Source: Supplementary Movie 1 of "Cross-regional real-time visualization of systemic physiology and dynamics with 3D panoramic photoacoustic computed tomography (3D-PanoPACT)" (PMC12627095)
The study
The authors build a photoacoustic scanner in which laser pulses are absorbed in tissue and the resulting ultrasound is picked up by a hemispherical array of 1024 detectors. They use it to image organs, brain and whole trunk in living mice.

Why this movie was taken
It is the single-organ test, using the liver of an anaesthetised adult nude mouse (trunk in water, isoflurane) with no contrast agent or label. Each volume comes from one 1064 nm pulse, at 25 volumes per second; signal comes from light absorption, mainly by blood. Left: greyscale image, apparently the trunk from the front, with a white box marking the enlarged region. Right: 3D rendering of that region in a wireframe box, shown in different views; colour is normalised photoacoustic amplitude, blue (0) to yellow-green (1). Scale bar 3 mm. No clock is printed; playback speed is not stated, and view changes are display, not animal movement.

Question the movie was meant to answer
What can be seen of the liver's vessels in 3D, and how do their position and signal change over time?

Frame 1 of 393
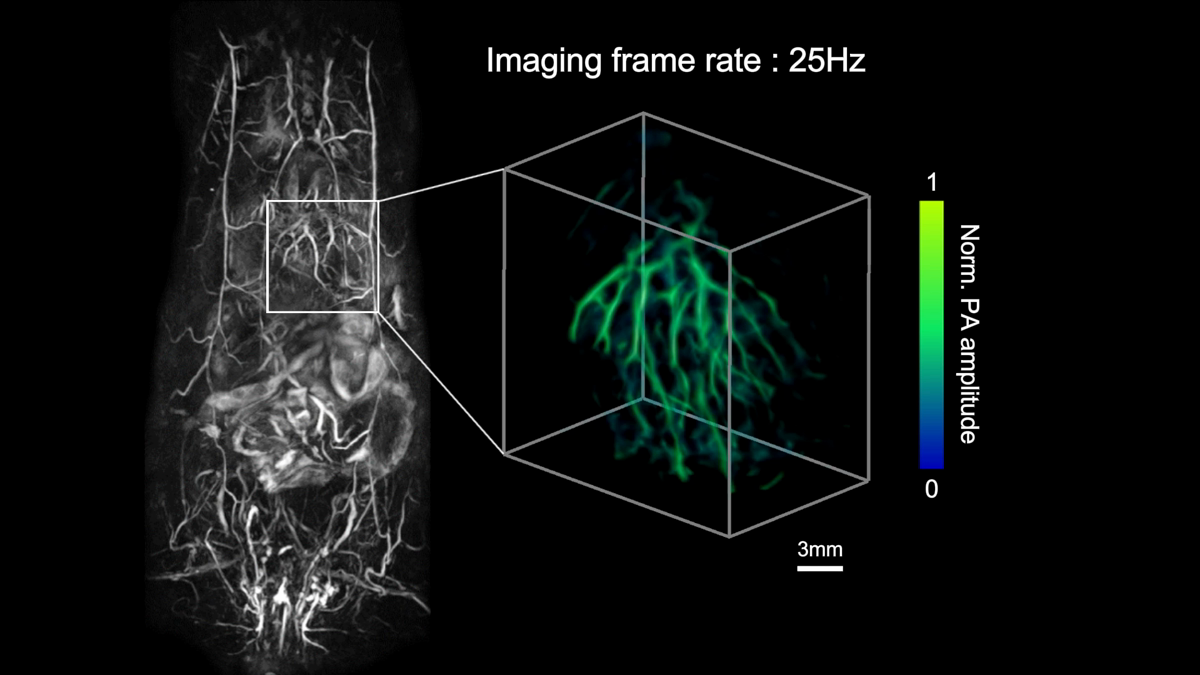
The liver receives nutrient-rich blood from the gut through the portal vein and oxygenated blood through the hepatic artery. Both streams mix in the sinusoids, where hepatocytes exchange solutes with plasma, and hepatic veins then drain into the vena cava just beneath the diaphragm. Haemoglobin in red cells supplies most of the contrast here, so the blood columns of larger vessels stand out, while sinusoids are too fine to resolve and hepatocytes stay dark.

In this first volume, the liver's larger vessels are filled with blood and form a branching tree, whose limbs fan out toward the tail and sides and converge toward the head. That convergence near the diaphragm suggests hepatic veins, although portal branches may be interwoven and a single wavelength cannot separate them. Most trunks have mid-scale amplitude and fade toward their tips, probably because thinner vessels hold less blood and deeper ones receive less light.

The liver lies against the diaphragm, so each breath should push it tailward and let it recoil. At 25 volumes per second, imaging is fast enough to follow anaesthetised breathing, and perhaps the heartbeat. One volume gives neither breathing phase nor flow direction; later volumes must separate real displacement from the changing view.

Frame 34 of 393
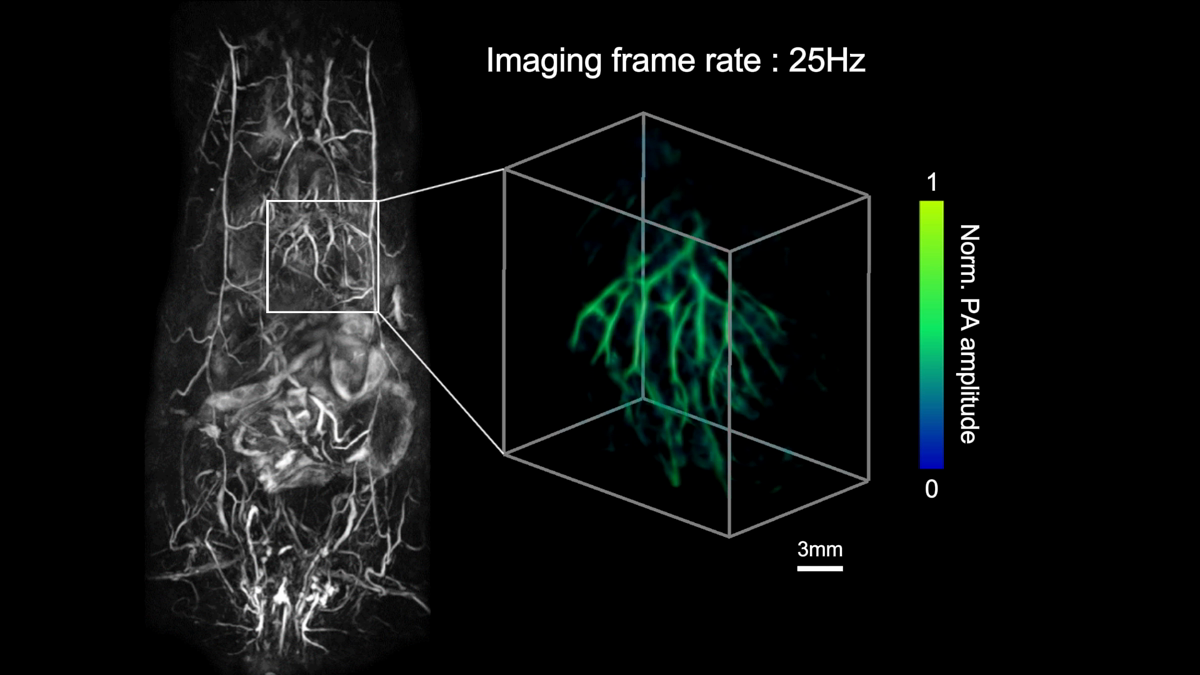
The liver holds nearly still for most of this interval, then moves with what is probably a breath. Its venous-looking tree keeps its position through a long rest, and in the last two new volumes it moves tailward by about 0.8–0.9 mm in projection. The viewing box has not turned, so this is tissue displacement. A long rest followed by rapid movement fits isoflurane breathing, in which a contracting diaphragm briefly pushes the liver tailward after an expiratory pause.

The liver is carried almost as one piece: branches from the head-side trunk to well down the tree, near and far, shift by nearly the same amount. Only the lowest visible ends lag, and these lie along the tailward limit of the imaged volume, where vessels are probably cut off rather than ending. Nothing here shows that the liver is compressed.

Many thin tailward and far-side vessels have dimmed while the main trunks stay distinct. Some have probably slid past that limit; changed depth or illumination, or less blood, could add to it. Even at rest the signal flickers: a tailward far-side patch flares near frames 14, 20 and 24 and nearly vanishes between, while the tree stays still. Uneven light or gut tissue at the edge would fit better than a lasting change in blood.

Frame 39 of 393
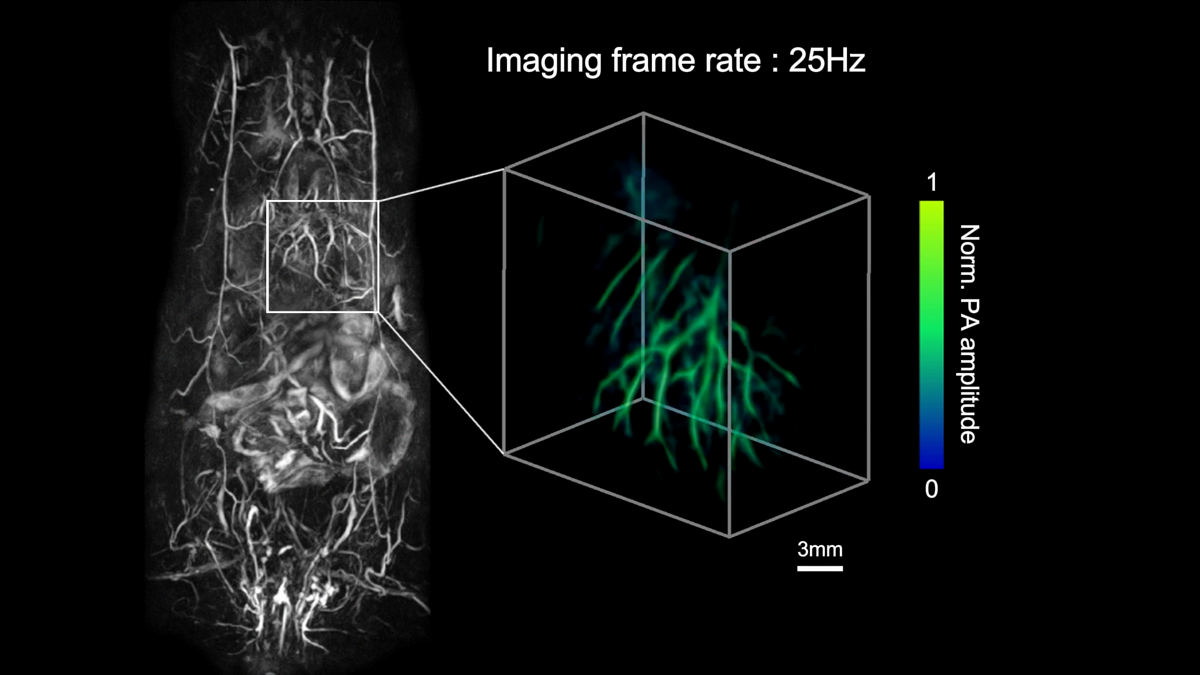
The diaphragm is probably completing an inspiratory stroke, driving the liver much farther tailward. Its recognisable vessel forks travel together by about 4.3 mm in projection, with about 1.5 mm of sideways shift, while the viewing box stays fixed. The steps shrink from about 2 mm to 1.3 mm and then 1 mm per new volume, so the stroke is slowing but had not stopped. With the onset already seen, the descent is about 5 mm. Some movie frames repeat the previous volume; the whole stroke spans about five new ones, or roughly 0.2 s at 25 volumes per second if none is skipped. That is plausible for a breath and far too large for cardiac pulsation.

The main tree keeps its branching order and spacing, so the liver is carried almost rigidly. The finest tailward branches disappear, most likely because they pass beyond the tailward limit of the imaged volume.

Headward of the liver, evenly spaced parallel vessels emerge in the vacated space and hold their place while the liver moves on. Their spacing and steadiness suggest intercostal vessels between ribs, probably unmasked as lung expands behind them. The diffuse patch farther headward strengthens and shifts tailward; it may be the heart, but its identity is uncertain.

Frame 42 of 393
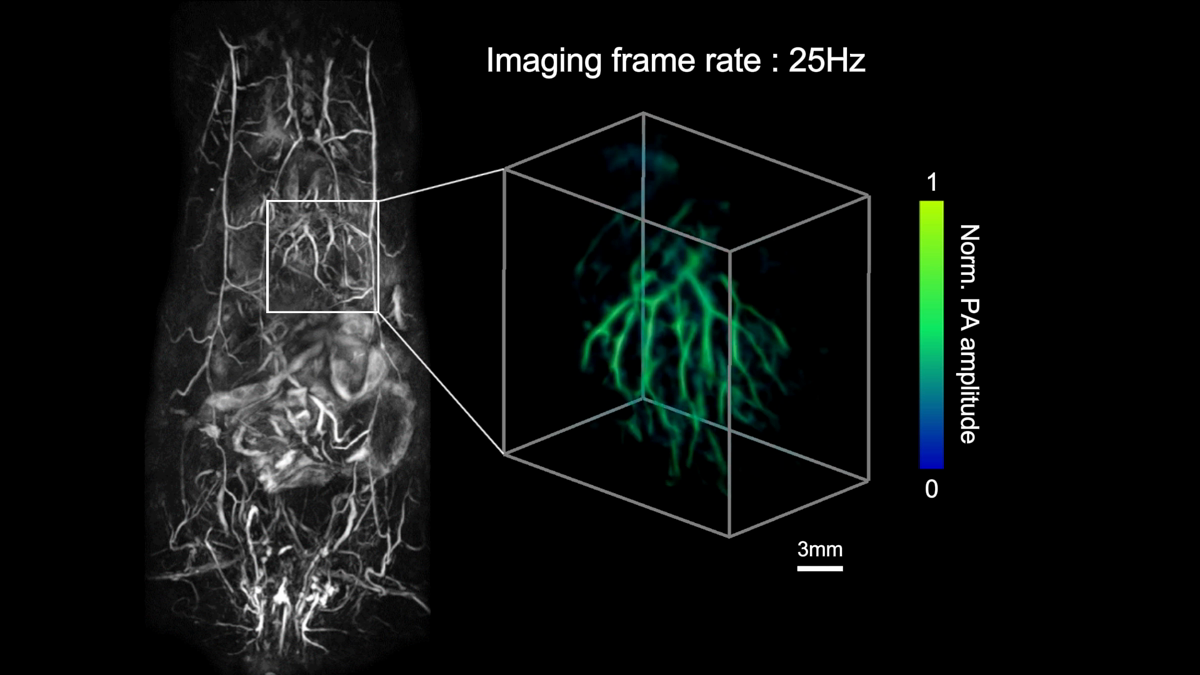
The liver is recoiling toward the head, most likely because the diaphragm has relaxed and expiration has begun. Its recognisable forks travel back by about 3.3 mm in projection and swing back about 1 mm sideways while the viewing box stays fixed. This recovers roughly two-thirds of the descent within two new volumes, about 0.08 s if none is skipped. Expiration at rest is usually passive: elastic lungs and chest wall pull the diaphragm up, and abdominal pressure pushes the liver after it.

The vascular tree returns with the same branching order. Its far-side branches briefly break up during the recoil, then reappear with many fine tailward vessels. Such rapid recovery suggests that their dimming came mainly from movement out of the imaged region, tilt or illumination rather than lasting loss of blood.

The presumed intercostal vessels fade as the liver returns, tying their visibility to breathing but not proving their identity. The diffuse headward patch breaks into two parts at the start of recoil, then merges and shifts headward, consistent with a heart coupled to the diaphragm through the pericardium.

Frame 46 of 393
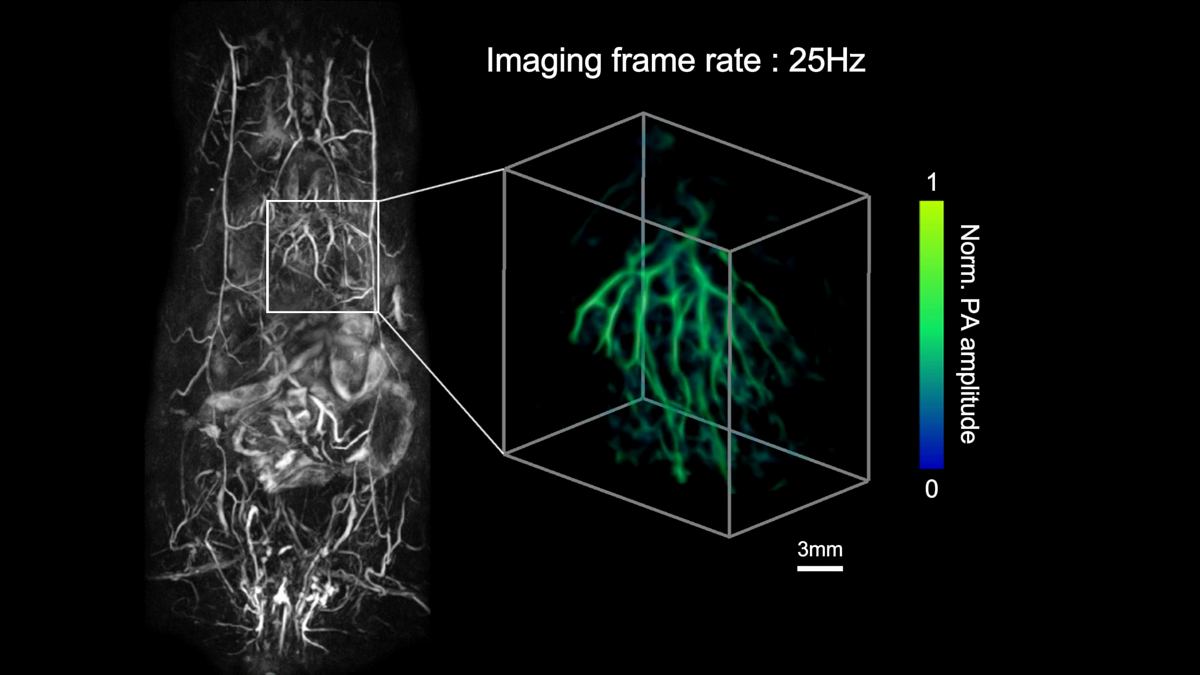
The liver is finishing its recoil and settling as the diaphragm reaches the slow end of expiration. Its main forks move headward by about another 1.6 mm in projection, some 1.1 mm of it in the first step, then creep through the next two new volumes. Such deceleration fits passive recoil, in which the elastic force pulling the diaphragm back weakens as the lungs empty.

The liver moves back almost as one piece, with only a slight tilt, a few degrees at most, still being undone. Near-side and far-side branches shift together, and far-side ones look longer because their outer parts become visible again. Fine tailward vessels return mainly with the first large step; their later small rise is no bigger than ordinary flicker, so it gives no clear sign of delayed refilling.

At the apex, a curved trunk becomes continuous with the tree, possibly a hepatic vein nearing the vena cava. The presumed intercostal vessels fade further, and the headward patch shrinks as it moves toward the edge of the volume.

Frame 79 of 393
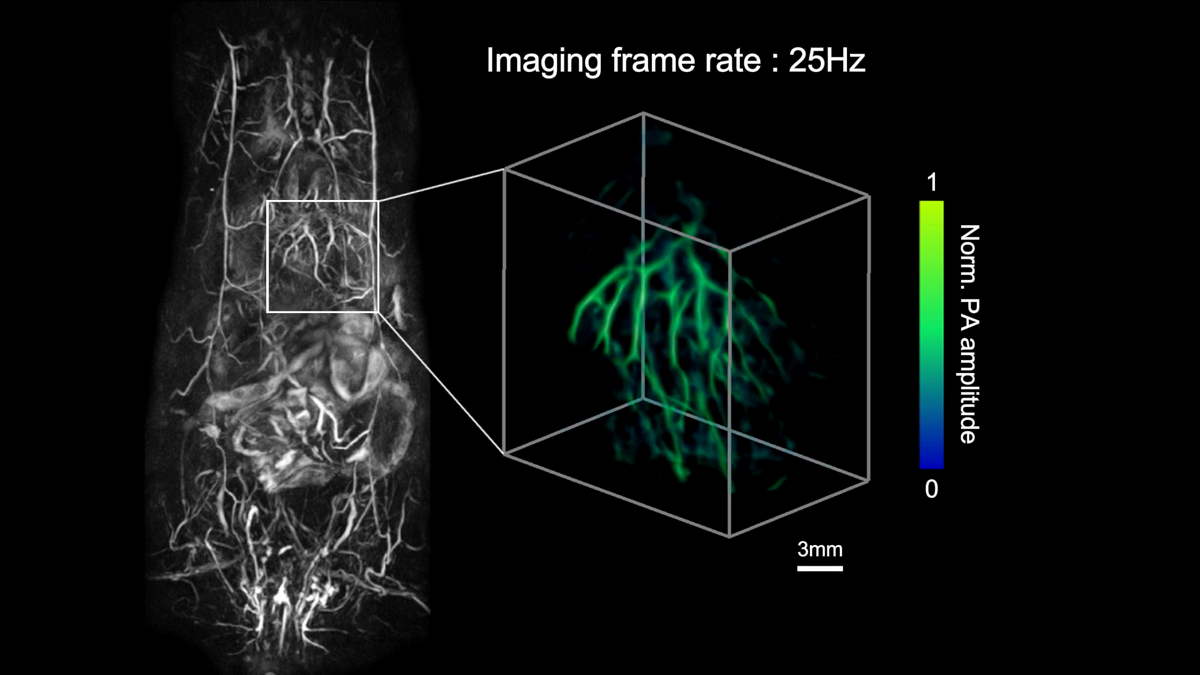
The liver is resting at its end-expiratory position, with the diaphragm presumably relaxed between breaths. Its main forks and outer tips creep by only about 0.2 mm more and then hold their place, so recoil was essentially complete by the previous volume. At 25 volumes per second, with repeated frames left out and none skipped, this pause has lasted about 0.9 s against roughly 0.4 s for the breath, implying fewer than about 47 breaths per minute. Isoflurane-anaesthetised mice elsewhere breathed at about 75–97 per minute (PMC4858227), so this one is probably fairly deeply anaesthetised.

The curved trunk at the apex stays joined to the tree and the presumed intercostal vessels remain faint, as expected with the liver back at rest.

Signal flickers from volume to volume, by a few percent in the trunks and about ten percent in faint far-side and apical vessels, with all of them rising and falling together. The dimming at the end is one such brief dip, shared by the trunks. Pulse energy or a shared blood pulsation could cause this; no part of the liver is starting to move. The forks also tremble by only about 0.01–0.02 mm, roughly once every five volumes, which might be the heart but is close to the limit of measurement.

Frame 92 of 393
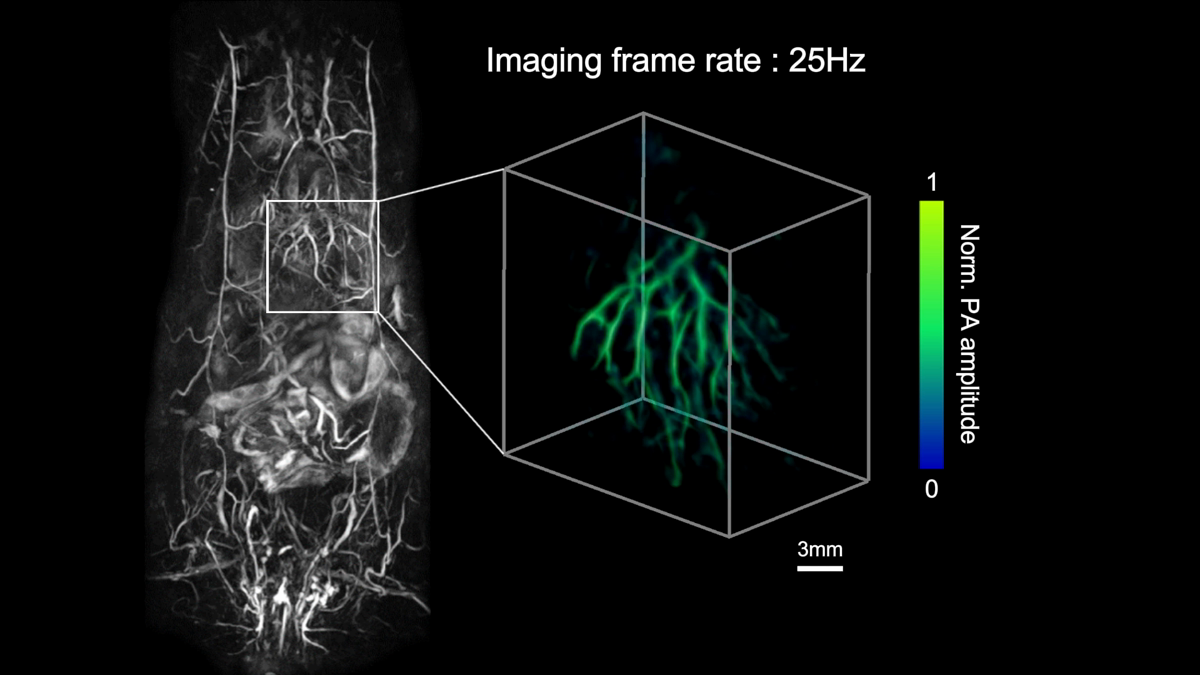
The liver has stayed at its end-expiratory rest for most of this interval and is now being pushed tailward again, most likely by the start of a second inspiration. Its forks hold position until frame 90, then move about 1.2 mm in projection within two new volumes. The similar onset last time was about 58 frames, or about 40 different volumes, earlier. At 25 volumes per second that is 1.6 s, or about 37 breaths per minute, and slower if any volumes were skipped. This is slow breathing, consistent with isoflurane, though one interval cannot establish regularity.

The liver again starts moving as one piece: the headward trunk, the forks and most branches down the tree shift by nearly the same amount. Only the lowest visible ends lag, at the tailward limit of the imaged volume, where the vessels are probably cut off. Fine tailward vessels fade sharply with this movement, as expected if they slide past that limit, while the headward patch, possibly heart, strengthens.

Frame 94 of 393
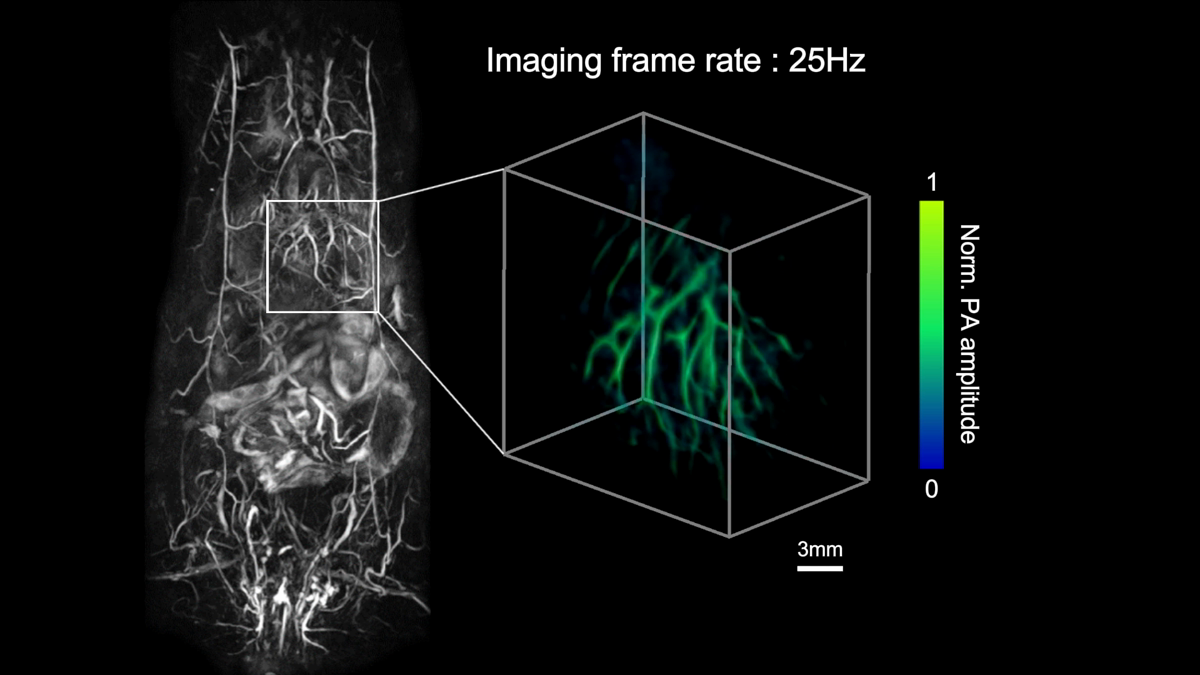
The diaphragm is now in the fast phase of this second inspiration, driving the liver tailward. The liver's main forks travel together by about another 1.7 mm in projection, with about 0.8 mm of sideways shift. All of this comes in a single new volume, so the speed is about 40 mm/s if no volume was skipped. The descent so far is about 3 mm, still short of the first breath's, so the stroke may not have peaked.

The liver is mostly carried as a unit: the tree keeps its branching order and its main trunks stay distinct while fine tailward vessels thin further. Some far-side branches instead become more distinct, which argues against a uniform loss of blood and favours movement, tilt or a change in illumination.

The parallel, presumed intercostal vessels reappear in the space the liver vacates, repeating their emergence in the first breath. That strengthens their link to inspiration, though not their identity. The headward patch broadens and shifts tailward, as a heart tethered to the descending diaphragm would.

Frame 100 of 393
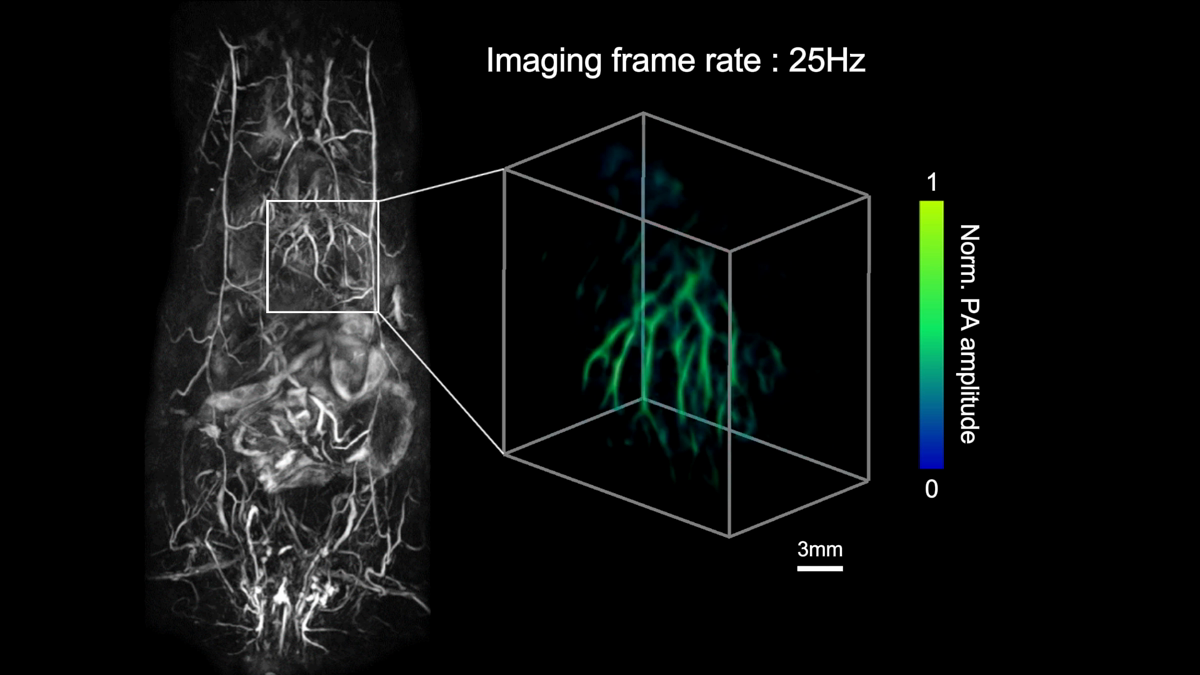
The diaphragm completes its second inspiratory stroke and is probably already relaxing. The liver's forks and outer branches move tailward by about another 2.4 mm in projection and are lowest at frames 98–99, about 5.4 mm below rest, then recoil by about 1.9 mm in one new volume. The liver ends this interval within about 0.5 mm of where it began. The two peaks are about 59 frames apart, close to the onset spacing; this is the same single interval between two breaths seen again, so it cannot prove a steady rhythm.

The liver does not simply retrace its path. It shifts sideways by up to about 1.6 mm during descent, then loses almost all of that in the last downward step, before it rises, and recoils along the other side of the loop. Perhaps the lobes tilt as the diaphragm unloads, or the chest wall and diaphragm relax out of step.

The presumed intercostal vessels, despite one brief dimming, are clear at peak descent and fade with recoil, as in the first breath. The headward patch divides into two parts at peak descent, possibly different portions of the heart, although movement relative to the imaged volume could also explain this.

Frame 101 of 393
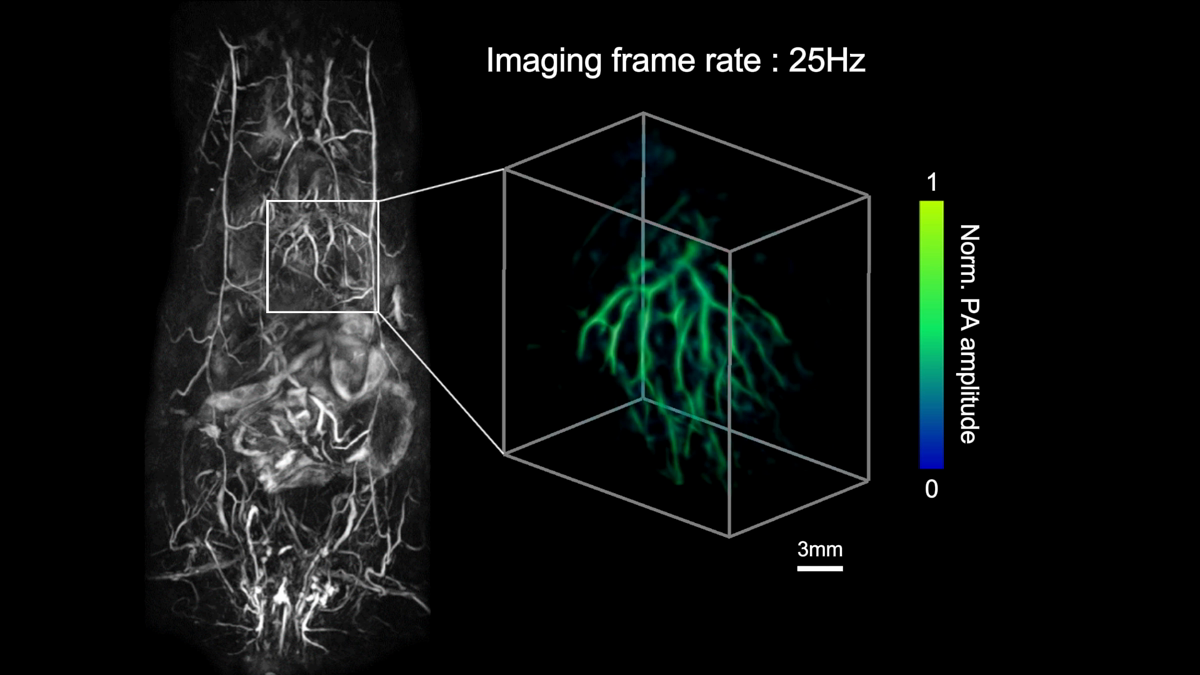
The liver is now in the fastest part of its second recoil, as the relaxed diaphragm is pulled headward by elastic lungs and chest wall. In one new volume its main fork moves about 2.1 mm headward in projection and its near-side branches about 2.3 mm, roughly 50–55 mm/s if no volume was skipped. The quickest inspiratory steps covered about 1.7–2 mm per volume, so recoil here is only slightly faster than the push.

The liver still moves almost as a unit, with a slight tilt of a few degrees being undone. Far-side branches, faint and fragmentary a volume ago, become long and continuous, and fine tailward vessels brighten. Blood could hardly refill so many branches in about 0.04 s, so a return into the imaged region, tilt or illumination probably explains most of this, as after the first breath.

The two headward patches give way to one fainter patch farther headward, so their separation was transient and need not mark different parts of the heart.

